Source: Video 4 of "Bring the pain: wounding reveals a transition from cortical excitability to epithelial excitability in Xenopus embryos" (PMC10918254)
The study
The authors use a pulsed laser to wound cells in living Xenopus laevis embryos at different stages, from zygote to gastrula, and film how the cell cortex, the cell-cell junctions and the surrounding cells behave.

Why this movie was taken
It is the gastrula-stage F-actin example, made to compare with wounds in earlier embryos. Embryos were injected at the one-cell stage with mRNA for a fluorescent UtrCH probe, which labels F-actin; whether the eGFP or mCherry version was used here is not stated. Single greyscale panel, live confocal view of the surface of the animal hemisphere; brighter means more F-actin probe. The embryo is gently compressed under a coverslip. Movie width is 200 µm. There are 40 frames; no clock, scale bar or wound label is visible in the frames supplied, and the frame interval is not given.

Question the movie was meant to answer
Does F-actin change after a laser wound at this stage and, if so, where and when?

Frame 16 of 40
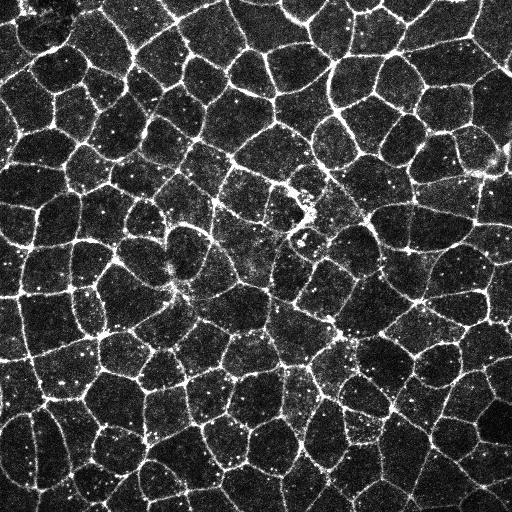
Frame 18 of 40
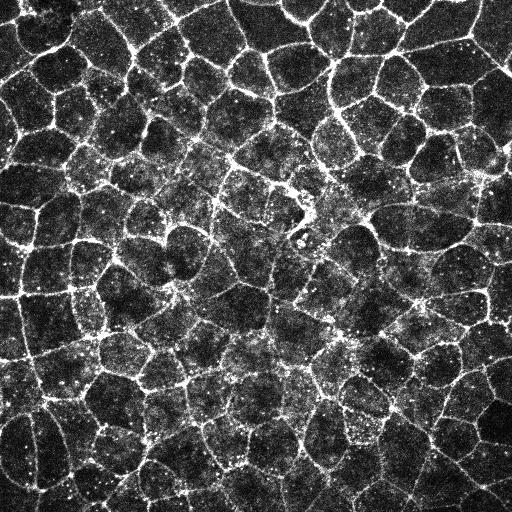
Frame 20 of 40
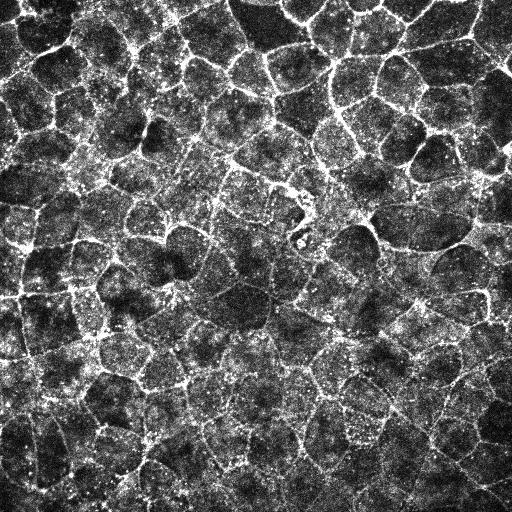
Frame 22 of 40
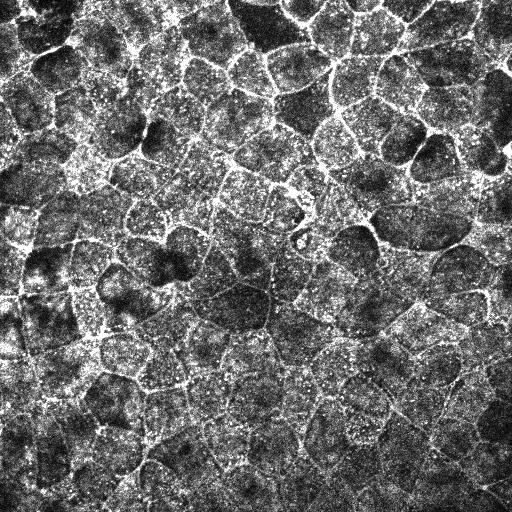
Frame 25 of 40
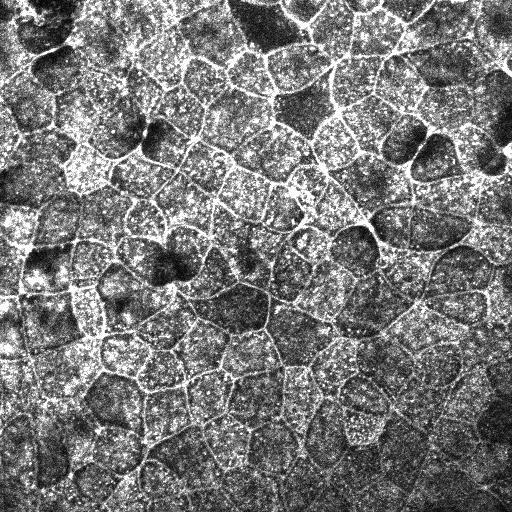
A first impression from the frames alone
Radiating F-actin streaks appear at both ends of an unfinished cytokinetic cleft during the wave. Seen: from about frame 16 a fan of fine F-actin streaks and puncta spreads from the vertex just below the cleft. It is clearest in frames 17-20 and largely gone by about frames 22-23. Comb-like streaks also appear beside the small round cell at the upper end of the cleft in about frames 17-24. These are more oriented than the haze and speckle in ordinary cells, and the lower fan is among the earliest strong responses outside the target. Inference: neighbours at the cleft ends may send out protrusions or pull on stressed vertices where the new junction is incomplete, making division sites hot spots of the wound response. Alternatively, slanted lateral membrane comes into focus there. The earlier notes do not describe this structure.

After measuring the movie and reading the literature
Actin streaks beside one unfinished cell division
As a wound-triggered actin wave crosses a frog embryo's skin, a cluster of bright streaks appears at one end of one unfinished cell division, but whether division sites do this in general, or whether image focus contributes, cannot be told from this one movie.

The test that would decide this cannot be run: there is no z-stack, membrane marker or second embryo. What follows is one cluster of streaks in one movie.

A laser wound in the frog gastrula epithelium sends out a wave in which actin rises on cell tops and then along borders. The first reader saw streaks fanning from both ends of an unfinished division and suggested division sites are hot spots.

The lower cluster is real. Streaks and dots appear below the cleft from frame 16. Line-like signal off the old junctions rises from about 1 to 4.5. The site ties for strongest in the field in frames 17-19 and is strongest in the later windows up to frame 24. It is small: a wider measuring window loses its rank. It is not among the first responders, ranking 6 of 28 at frame 16, and has not gone by frame 23. A true radial arrangement is unproven because the test failed its own control. The upper comb is visible but ordinary, 18 of 43.

Do division sites share it? A clear fan appears at 1 of 10 ends. All ten average like ordinary corners in frames 17-20 (p 0.35). The six ends of incomplete divisions lean upward then (p 0.063) and more so in frames 22-24 (p 0.006). Without the fan itself these become 0.19 and 0.034, and they vary with mask settings. They are uncorrected, from three cells. So a division link is neither shown nor excluded.

My preferred reading is a local mixture: wave actin lighting up a vertex that was already thick and folded, with some change in imaging height. Across 145 ordinary vertices, pre-wave brightness and junction area predict the gain weakly. The paper's late-blastula supplementary figure shows the response beginning at borders. Against me, these factors leave this site 4.8 SD unexplained, so ordinary response plus thickness is not enough.

Focus is a serious rival. Nearby junctions dim from 175 to 154 and lose most contrast, and the cleft's midzone spot fades and returns. Junctions at this vertex dim more than at 98% of ordinary ones, yet dimming does not predict streaks elsewhere (rho 0.06). Interior puncta fade less than junctions, but speckle confounds that. Actin leaving junctions would look alike.

Published tension on cadherin is similar in dividing and non-dividing Xenopus cells, which weakly disfavours a stressed-junction mechanism. The source shows this field in Figure 4 without resolving the cluster and does not discuss it in the text read. My searches found no report of it. What remains as new is one sharp cluster at one division end.

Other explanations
1. Focus or height change as the sole cause, about 25%. For: near-wound junction intensity falls 175 to 154 and contrast 78 to 29, then recovers; the cleft midzone spot falls from 52-58 to 33 and returns to 60 or more; strong local junction dimming. Against: interior puncta lose less (70 to 54) than junctions (91 to 55), though rising speckle inflates the puncta; junctions later overshoot in intensity; rho 0.06 as above. Loss of junctional actin would look the same. A z-stack is needed and does not exist here.
2. Division-linked response (neighbours' protrusion or pulling), about 20%. For: A_low is an outlier, C_low is 2.3 SD and B_low 1.8 SD above fit, and B_low has high intensity (rank 2/54 in 17-19). The six incomplete-division ends average percentile 0.66 for ridge in 17-20 (p 0.063; 0.02-0.36 across mask settings) and 0.76 in 22-24 (p 0.006; 0.002-0.27). Without A_low: p 0.19 in 17-20 (0.07-0.41) and 0.034 in 22-24 (0.018-0.13). These one-sided p values are uncorrected and the two ends of a cell are not independent. Against: all ten ends in 17-20 average 0.51 (p 0.35); plain intensity of the six gives p 0.13; A_up, C_up and D_low fall below fit. Flow near the cleft is slightly outward but within its error. Cadherin tension was similar in dividing and non-dividing Xenopus cells (PMC5361196), in unwounded blastula.
3. Noise or whole-frame drift, under 5%.

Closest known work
Nearest opened: PMC10918254 (source), same wave and field, with actin starting at borders in late blastula. What is left as new is only the sharp streak cluster at one end of one unfinished division, 1 of 10 ends.
PMC5361196 (opened, passages): tension on cadherin similar in dividing and non-dividing Xenopus cells; cites vinculin recruitment and cadherin stabilisation at the division site. No wound, no streaks in the passages read.
PMC5140269 (opened, passages): calcium-mediated actin reset in cultured cells, with global loss of cortical/apical actin; not about division sites.
PMC6562445 (abstract only): neighbour cells crossing a furrow in Dictyostelium.
PMC13575793 (abstract only): Zyxin/LPP at stable junctional actin in Xenopus epithelium.

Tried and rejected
First vertex score placed the disc in the dark furrow, scoring the wrong pixels; discarded. I first rejected the division-site idea outright; a check showed a weak lean toward it for incomplete divisions, so I changed 'not supported' to 'cannot tell'. I first favoured prior thickness plus ordinary wave actin as sufficient (60%); the 4.8 SD residual argues against that, so it was weakened. Radial test failed its control. Optical flow noise is as large as its signal. Puncta focus test inconclusive. Ridge values at the fan in frames 34-40 (3.2-4.0) reflect thicker junctions entering the mask, not lasting streaks. Not run, because the data do not exist: z-stack, membrane marker, mosaic labelling, more embryos. The intensity results for the two widest settings in a check were cut off in the printout and are not used.

